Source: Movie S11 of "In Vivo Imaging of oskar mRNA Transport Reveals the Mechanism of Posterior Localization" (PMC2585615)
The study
Oskar mRNA must reach the posterior pole of the Drosophila oocyte during mid-oogenesis, and how it gets there was disputed. The authors film fluorescently labelled oskar mRNA particles in living stage 9 egg chambers, in wild-type and in mutants that disturb the localization, and track the particles by hand.

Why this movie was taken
It is one of a set of mutant movies. The oocyte is mutant for Tropomyosin II (TmII gs, a P-element allele; label "tmIIgs"; the caption calls it a germline clone). GFP-Staufen, an RNA-binding protein used as a marker for oskar mRNA particles, appears as small bright dots; the large grey round structures are yolk vesicles. Wide-field, deconvolved imaging in a single focal plane; posterior is to the right. The movie opens with a wide view (scale bar 20 µm); its last frame is a view without label or scale bar, apparently an enlarged region, with coloured lines that are probably particle tracks. The frame interval is not stated for this movie (about 0.5 s in related ones).

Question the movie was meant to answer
Are GFP-Staufen particles present in this mutant, where are they, and how, if at all, do they move?

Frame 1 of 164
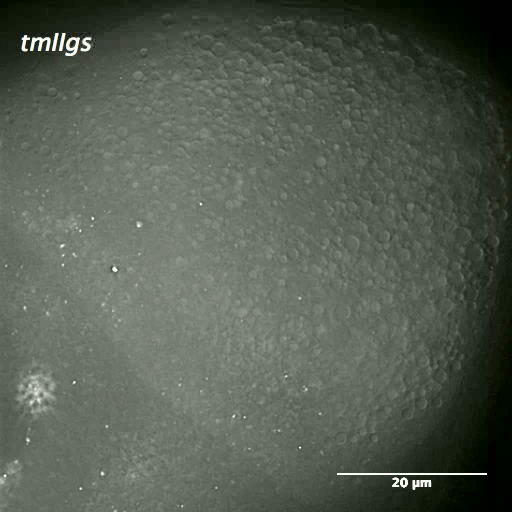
This oocyte still contains GFP-Staufen particles, but the mutation appears to have left them far from their destination. Normally, nurse cells make oskar mRNA and pass it into the oocyte at the anterior. Staufen joins the RNA in particles, and kinesin-1 carries these along a weakly polarised microtubule network, in many directions but with a slight posterior bias. Oskar made from the RNA at the posterior pole then specifies the germ plasm and abdomen.

Tropomyosin II is needed for this localization. It was long known as an actin-binding protein, and later work showed that one isoform from this gene recruits kinesin-1 to oskar particles (PMC5286366). The mutant therefore tests whether particles fail to form, fail to move, or move without being retained.

Here, discrete particles exist, so assembly is not abolished. The yolk-filled oocyte ends anteriorly at a straight, oblique border, and the yolk-free cytoplasm beyond it is most likely nurse cells. Staufen particles lie on both sides. Those in the oocyte are mostly in the yolk-poor cytoplasm behind this border, with very few among the yolk that fills the posterior half. The posterior cortex shows no Staufen crescent in this focal plane. The large, diffuse rosette lies on the nurse-cell side and could be a Staufen-rich aggregate or an out-of-focus structure. A single frame cannot show whether the particles are stalled or moving without net progress.

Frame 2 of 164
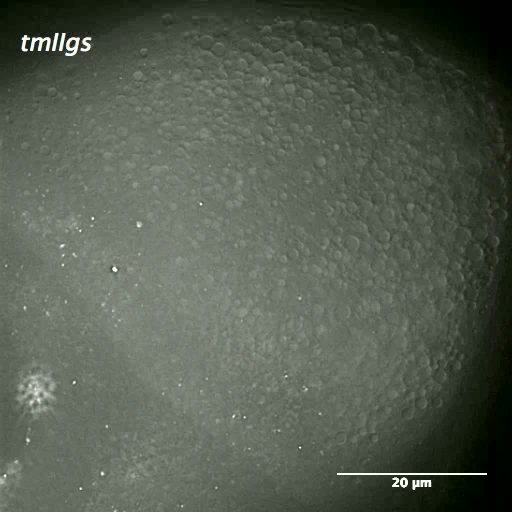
The Staufen particles made no visible move over this single step. Those scattered through the anterior cytoplasm, the small group near the largest bright particle, and the few along the side of the oocyte all keep their positions, as do the yolk vesicles.

This does not yet show that transport has failed. In wild-type oocytes, only a minority of oskar particles are moving at any moment, typically at a few tenths of a micrometre per second. If the interval here is near the half second of related movies, a particle carried by a motor would shift by only about 0.2 µm, which is hard to see at this scale. Because the yolk is equally still, the opening view may also simply be held or repeated. Particles stalled without kinesin and particles pausing between runs would look the same here, so only longer tracks can separate them.

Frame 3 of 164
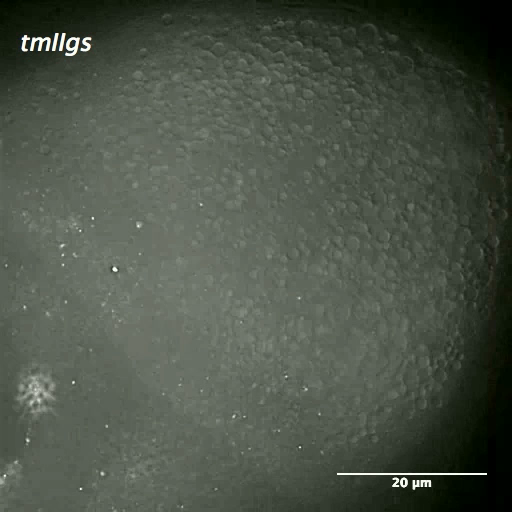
The Staufen particles again show no clear transport. The largest particle, the short row of three near it, and the scattered particles beside the rosette all stay within about 0.1–0.2 µm of their earlier positions, which is too small to tell from flicker. Some faint particles in the yolk-poor cytoplasm weaken or sharpen, but this could reflect slight focal drift or compression, so it is not evidence that particles assemble or fall apart.

The yolk vesicles keep their arrangement too, so no strong cytoplasmic flow is sweeping the particles along over this step. Cytoplasmic drag or crowding, or tethering to actin or microtubules, could be holding particles that have no active motor. That would fit poor kinesin-1 loading without Tropomyosin, but ordinary pauses remain equally possible over so few frames. The rosette also keeps its place and overall form, leaving its identity unresolved.

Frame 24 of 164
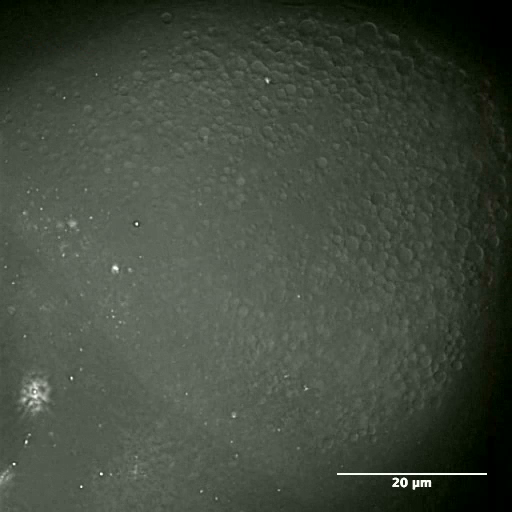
One small Staufen particle makes a fast run, so active transport survives in this mutant, while most other particles stay almost where they were. The runner starts beside a yolk vesicle at the anterior edge of the yolk and travels about 3 µm between frames 3 and 10, mainly across the oocyte with almost no gain toward the posterior, before it fades from view. Some movie frames repeat the previous image; counting only distinct images, at about 0.5 s each as in related movies, its speed is about 1 µm/s. The adjacent yolk vesicle does not follow, so flow cannot explain it, and diffusion would not be so directed. A motor on a microtubule is the likely cause, though the movie cannot tell kinesin from dynein.

The largest particle, the isolated one posterior to the anterior cluster and several near the rosette shift by only a few tenths of a micrometre. Long pauses are also usual in wild type, where most oskar particles are stationary at any moment (PMC5286366), so this parking fits inefficient kinesin engagement without proving it.

Other particles appear among the yolk on one side while some fade on the other. They sharpen or dim in place, and different yolk vesicles come into view, so a slow shift in focal plane explains this better than delivery or loss. The rosette tightens around a bright centre as focus changes, favouring an out-of-focus object. The posterior cortex still has no Staufen crescent.

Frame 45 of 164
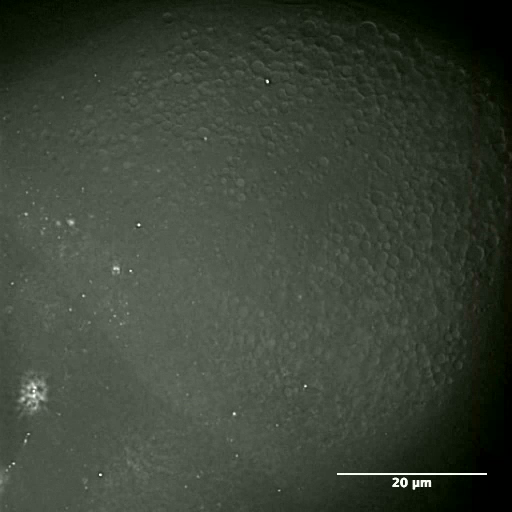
Some Staufen particles move well beyond the drift of their surroundings, although most remain parked. At the anterior edge of the yolk, a small particle travels about 1.4 µm, mainly toward the anterior and partly across the oocyte, mostly between frames 32 and 42, and then stops. At about 0.5 s per distinct image it averages roughly 0.4 µm/s and peaks near 0.6 µm/s, within reach of a motor.

On the nurse-cell side, a bright particle near the rosette covers about 2.2 µm between frames 24 and 34, at about 0.7 µm/s, and then fades. Movement is therefore not limited to faint particles. Farther along that side, two neighbouring particles travel together for about 2 µm at roughly 0.3 µm/s, which could be local flow or two particles bound to one moving structure. Nurse-cell transport says little about the posterior step, which happens inside the oocyte.

The isolated particle posterior to the anterior cluster creeps only about 0.3 µm toward the posterior, and the large particle and its small neighbour move little more than 0.1 µm. At least one central yolk vesicle shifts by a similar amount, so this small movement could be weak flow or settling. Particles among the yolk sharpen in place as the focus continues to drift. The posterior cortex gains no visible Staufen.

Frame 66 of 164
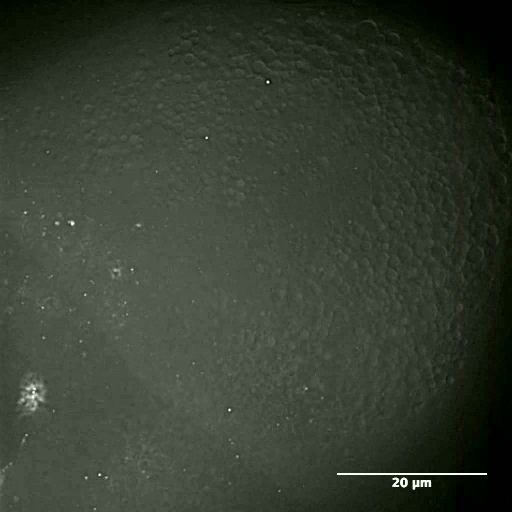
Two Staufen particles in the oocyte make short moves that stand out from their surroundings, and neither is directed at the posterior pole. A small particle in the yolk-poor cytoplasm moves about 0.85 µm toward the anterior between frames 48 and 56, starting near 0.5 µm/s and slowing to about 0.2 µm/s, and then stops. A brighter one, nearer the side of the oocyte, shifts about 0.75 µm obliquely toward the anterior, mainly between frames 56 and 60, and also stops. At about 0.5 s per distinct image its speed is roughly 0.5 µm/s.

The nearest neighbours barely move in either case, so bulk flow is an unlikely cause. Brief runs are plausible, perhaps by residual kinesin-1 or by dynein, although a local push or release from a tether could look the same for such a short shift.

The particle that ran in the last interval now stays within about 0.15 µm, as a particle would after its motor disengages or stalls. On the nurse-cell side, another particle drifts slowly by about 1.5 µm. Elsewhere, the isolated particle near the anterior cluster blurs in place while others sharpen, consistent with continued focus drift rather than loss or delivery. The posterior cortex still shows no Staufen crescent.

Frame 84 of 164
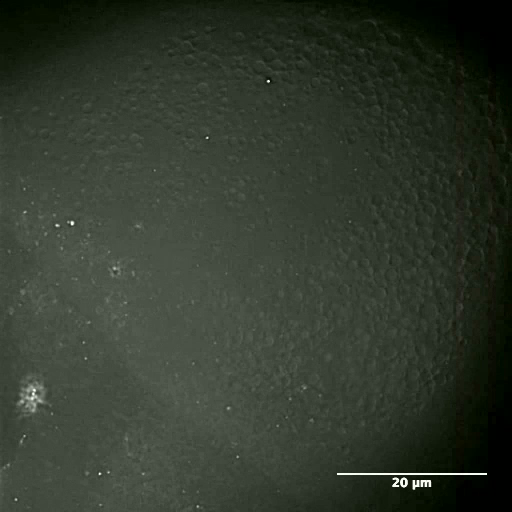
A Staufen particle at the border between the nurse cells and the oocyte moves about 3 µm in the posterior direction, mostly after frame 70. At about 0.5 s per distinct image its speed is roughly 0.6 µm/s, and neighbouring particles stay put, so a motor is likelier than flow. It starts on the nurse-cell side and ends where the oocyte cytoplasm appears to begin. It might be entering the oocyte, but the border is oblique and only one plane is in focus, so it could also be moving within one cell. Either way, it remains far from the posterior pole. On the nurse-cell side, another particle speeds up after frame 71, moves about 2 µm in a different direction and fades, so traffic there is still active.

Inside the oocyte, no clear run is seen. The small particles that ran earlier at the yolk edge stay parked, and the bright particles among the yolk and the largest one in the anterior cluster move by 0.1 µm or less, while the latter's close neighbour shifts about 0.2–0.3 µm. Such parking fits particles that assemble but rarely engage productive kinesin-1, though it cannot show whether they are tethered or held by crowded cytoplasm.

Several other small particles disappear or appear without a linking path, and different yolk outlines come into view, so focal drift is the likelier cause. The rosette stays about 3 µm across its bright core, which suits an extended Staufen-rich body on the nurse-cell side but does not exclude an out-of-focus object. The posterior cortex still has no crescent.

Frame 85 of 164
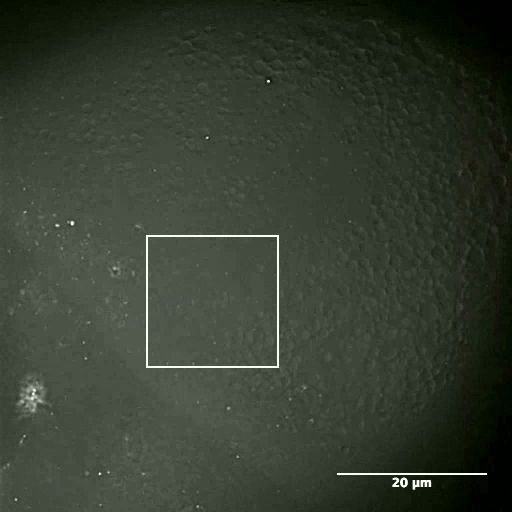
The Staufen particles do not visibly move over this single step: the anterior cluster, the rosette and the bright particles among the yolk all hold their places. The new square is the authors' annotation, probably marking the region to be enlarged.

The boxed cytoplasm, about 18 µm across, lies posterior to the anterior particles and reaches the edge of the yolk. It holds only a handful of small, faint Staufen particles, and those that can be matched to the previous frame have not shifted. Their presence shows that some Staufen gets beyond the anterior cytoplasm in this mutant, whether by residual motor transport, flow or diffusion.

The box includes the yolk-edge cytoplasm where small particles ran earlier, at frames 3–10, 32–42 and 48–56. The brightest particles may be large or tethered and so unrepresentative, whereas small ones make short runs that are easily missed at this scale. Tracking them is a fairer test of how well motor-driven movement survives without normal Tropomyosin II.

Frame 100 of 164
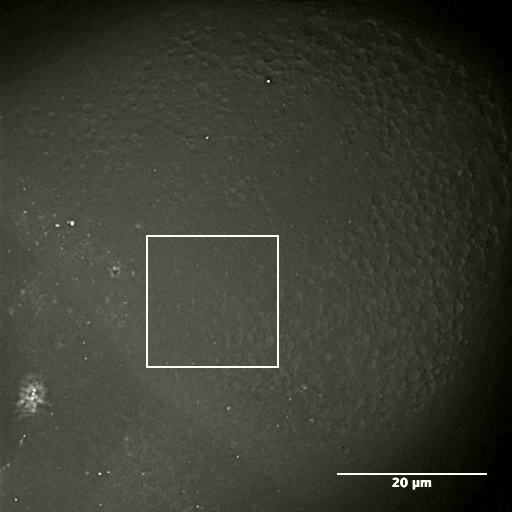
The Staufen particles tell us nothing new about transport here, because the movie is probably holding one still image while the box is displayed. The anterior cluster, the rosette, the particles among the yolk and even the faintest dots inside the box keep exactly the same positions, without the small jitter and focus changes that living cytoplasm showed earlier. Yolk outlines near the posterior only become crisper in place, which fits compression settling on a still rather than vesicles moving.

This stretch should therefore not be added to the evidence for parked particles, and the lack of movement I noted in frame 85 may belong to the same hold. What stands is the distribution: Staufen particles lie in the nurse cells and in the oocyte cytoplasm behind the nurse-cell border, with a few small ones in the boxed cytoplasm and no visible posterior crescent.

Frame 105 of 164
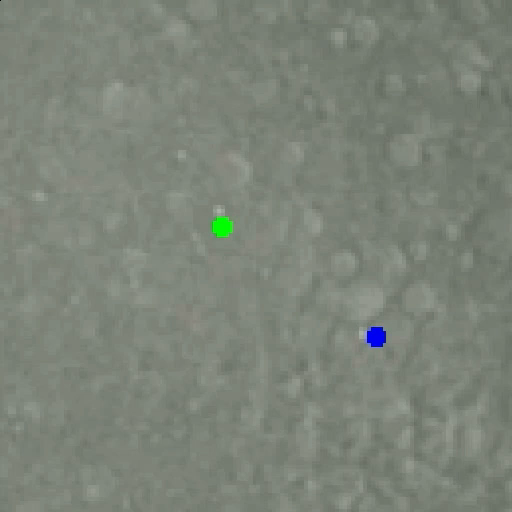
Small Staufen particles lie within the cytoplasm at the anterior edge of the yolk, and the authors have singled out two of them for tracking. The view has jumped to an enlargement of the boxed region, so its change from frame 100 is not something the oocyte did. One marked site is in yolk-poor cytoplasm and the other is beside a yolk vesicle, each with a faint particle about half a micrometre away. That gap could be movement since the mark was placed or simply an offset label, so it gives no speed or direction yet.

The yolk vesicles match this region in the movie's opening frame rather than its last, so the clip goes back to the start of the recording. The particle beside the yolk vesicle is the one that ran across the oocyte soon after the opening, so the enlargement shows the same event again at finer scale rather than a new one. A few unmarked particles nearby serve as controls: if they and the yolk stay still while a marked particle runs, transport rather than flow is acting.

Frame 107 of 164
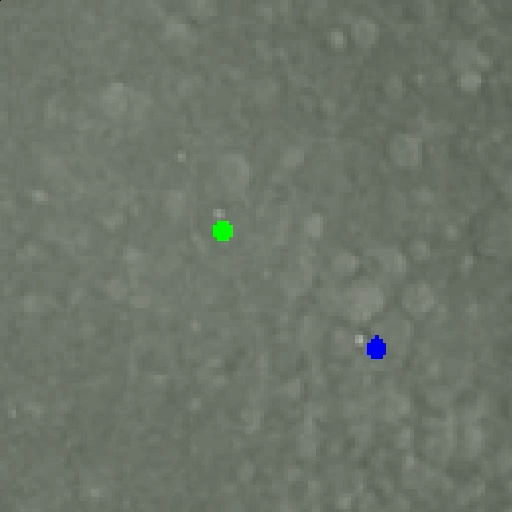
The Staufen particle beside the yolk vesicle begins the run already seen at low magnification, while its surroundings stay nearly still. Frames 105 and 106 are the same held image, so the change is a single step into frame 107. The particle shifts about 0.2–0.3 µm, mostly across the oocyte rather than toward the posterior, and the adjacent yolk vesicles do not follow. That argues against bulk flow. At roughly 0.5 s for this step it moves at about 0.5 µm/s, within the range of kinesin or dynein, although one step alone could not be told from a random jostle.

The other tracked particle moves only about 0.1 µm, barely more than the unmarked particles nearby, so it is still parked or only jittering. Each mark stays beside its particle, so the gap between them is mostly an offset label, not distance travelled.

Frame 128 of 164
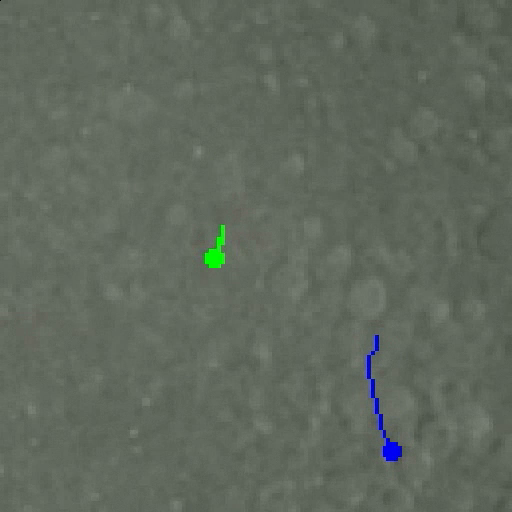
At higher magnification, the first tracked Staufen particle makes a fast, nearly straight run, which confirms active transport in this mutant. The particle itself can be followed for about 2.5–3 µm, to frames 112–114, and the authors' track continues to about 4 µm by frame 117. Some frames repeat the previous image; counting only distinct ones, at roughly 0.5 s each, its speed is about 1 µm/s. The yolk vesicles alongside shift by only about 0.1 µm, so flow cannot explain it, and diffusion would not give such persistence. A motor on a microtubule is the likely cause, though the movie cannot tell kinesin from dynein.

The run goes mainly across the oocyte, gaining only about 0.5 µm toward the posterior. The mark then stays put with no clear particle beside it, so the particle was probably lost from focus rather than seen to stop.

The second particle advances only about 1 µm, also mostly across the oocyte. That is slow and irregular enough to be local drift or brief motor engagement. Motility without normal Tropomyosin II may thus be rare or poorly directed rather than abolished.

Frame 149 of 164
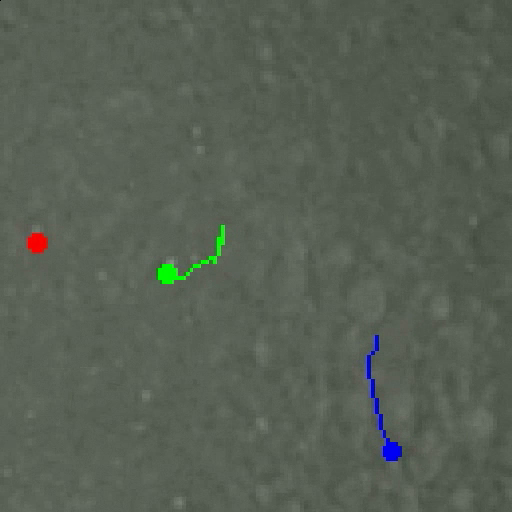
The second tracked Staufen particle now makes a directed run, mainly toward the anterior, so motility in this mutant is not confined to one exceptional particle. After creeping slowly across the oocyte, it travels about 1.4 µm, mostly between frames 136 and 146, then stops. This is the same run seen in the wide view, at frames 32–42. At about 0.5 s per distinct image it averages roughly 0.4 µm/s, reaching perhaps 0.6 µm/s. A bright unmarked particle nearby stays put, which argues against flow and makes motor engagement likelier than the local drift I allowed in frame 128.

The sharp turn from its earlier crosswise path could mean a switch to a differently oriented microtubule, or a change of motor. Movement away from the posterior is not by itself a mutant defect, since wild-type particles also run in many directions with only a slight posterior bias.

A newly tracked particle, farther anterior, shows only a few tenths of a micrometre of movement or jitter, so it may be paused. The first particle's completed track adds no new movement.

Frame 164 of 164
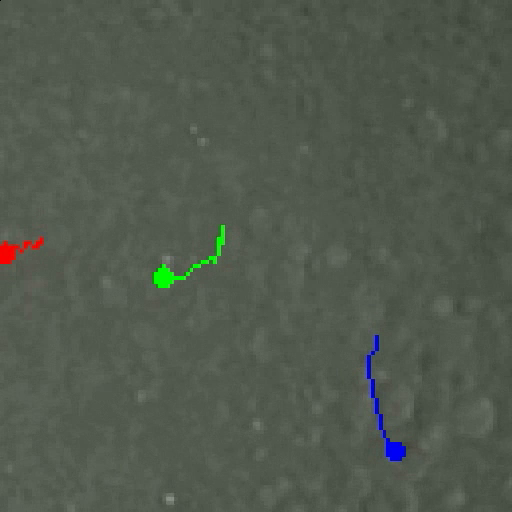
The third tracked Staufen particle, probably only pausing before, moves toward the anterior, so motility is now seen in all three tracked particles. It covers about 0.9–1.1 µm, mostly between frames 151 and 160, and this is the run seen in the wide view at frames 48–56. At roughly 0.5 s per distinct image it starts near 0.5 µm/s and then slows to about half that. Most nearby unmarked particles shift only 0.1–0.35 µm, without one shared direction, so flow is unlikely and intermittent motor engagement is plausible. It then reaches the edge of the enlargement, but in the wide view it stayed within about 0.5 µm there through frame 84, so it did stop.

The second particle stays visible and only jitters, which fits a motor that has disengaged or stalled. The first track still has no clear particle beside it.

Overall, particle assembly and some transport survive in this mutant, but no tracked run makes much progress toward the posterior. Poor kinesin-1 engagement, leaving few productive posterior runs, remains a good explanation. Ooplasm extracts from such mutants agree: less kinesin-1 on oskar particles and no excess of plus-end-directed runs (PMC5286366). Three chosen tracks cannot give the motile fraction or directional bias; that needs unselected particles compared with wild type.

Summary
Oskar mRNA enters the oocyte from the nurse cells, assembles into particles with Staufen, and is carried by kinesin-1 along weakly polarised microtubules to the posterior. In this Tropomyosin II mutant, GFP-Staufen particles still form. They lie on both sides of an oblique border, in what are most likely nurse cells and in the oocyte cytoplasm just behind them, with few among the posterior yolk. No posterior crescent is visible in this plane, whereas the companion wild-type movie shows many particles at the posterior cortex.

Frames 1–84 contain about 60 distinct images, roughly 29 s at the 0.48 s interval of related GFP-Staufen movies. Most bright particles stay parked, but several particles move. In the oocyte, one runs about 3 µm crosswise (frames 3–10), one about 1.4 µm (32–42) and one about 0.9 µm (48–56), the last two mainly anteriorly, and a brighter one shifts about 0.75 µm (56–60). On the nurse-cell side, a bright particle moves about 2.2 µm (24–34). At the border, another moves about 3 µm in the posterior direction (70–84). Many other appearances and losses are better explained by focal drift. Frames 85–104 are probably a held image.

The enlargement, frames 105–164 (about 20 s), replays frames 1–60 near the boxed region. Its three tracks are the first three oocyte runs above, not additional ones; the authors' mark extends the first to about 4 µm by frame 117. Neighbouring particles and yolk barely move, so motors are more likely than flow.

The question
The movie answers it partly. Particles are clearly present, near the border between nurse cells and oocyte and on both sides of it, with a few small ones near the yolk edge and no visible posterior accumulation (frames 1, 24, 85). Some move: the three tracks (frames 107–164) show runs at roughly 0.3–1 µm/s, assuming about 0.48 s per distinct image, with pauses before or after two of them. None gains much toward the posterior.

Residual motor transport therefore survives, while most bright particles stay parked. This agrees with extract work, in which such mutants have less kinesin-1 on oskar particles and lose the excess of plus-end-directed runs (PMC5286366). Parking alone is not a defect, because most wild-type particles are also stationary at any moment. The movie does not establish how many particles move, whether they are slower than wild type, or whether the posterior bias is lost. The tracks were selected, and the frame interval is not stated.

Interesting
1. The tracked oocyte runs involve small particles, while the largest ones there stay parked. Large particles may be tethered, hindered by crowding or short of active motors. Confidence is low, because few were tracked and one bright particle on the nurse-cell side did run. Unbiased tracking against particle intensity, separately in nurse cells and oocyte and with kinesin-1 labelled, would test this.

2. The second particle creeps crosswise and turns sharply before running anteriorly. It may switch microtubules or change motors, which would mean that it retains some motor capacity. I am fairly sure of the turn, but not of its cause. Imaging particles with labelled microtubule plus ends, and repeating after kinesin or dynein inhibition, would separate these.

3. One particle moves in the posterior direction where the nurse cells meet the oocyte (frames 70–84), and may be entering the oocyte. If so, delivery from nurse cells, which uses dynein, continues without normal Tropomyosin II. Confidence is low, because the border is oblique and only one plane is seen. A z-stack with the membrane or ring canals labelled would settle it.

4. A rosette, about 3 µm across its core, persists despite focal drift. It lies on the nurse-cell side, so it is not oskar mRNA stranded in the oocyte. It could be a Staufen-rich body or an out-of-focus bright object. The companion mago mutant has a similar structure on its nurse-cell side, so it is unlikely to be specific to this mutant. A z-stack with oskar RNA labelling, in mutant and wild type, would identify it.

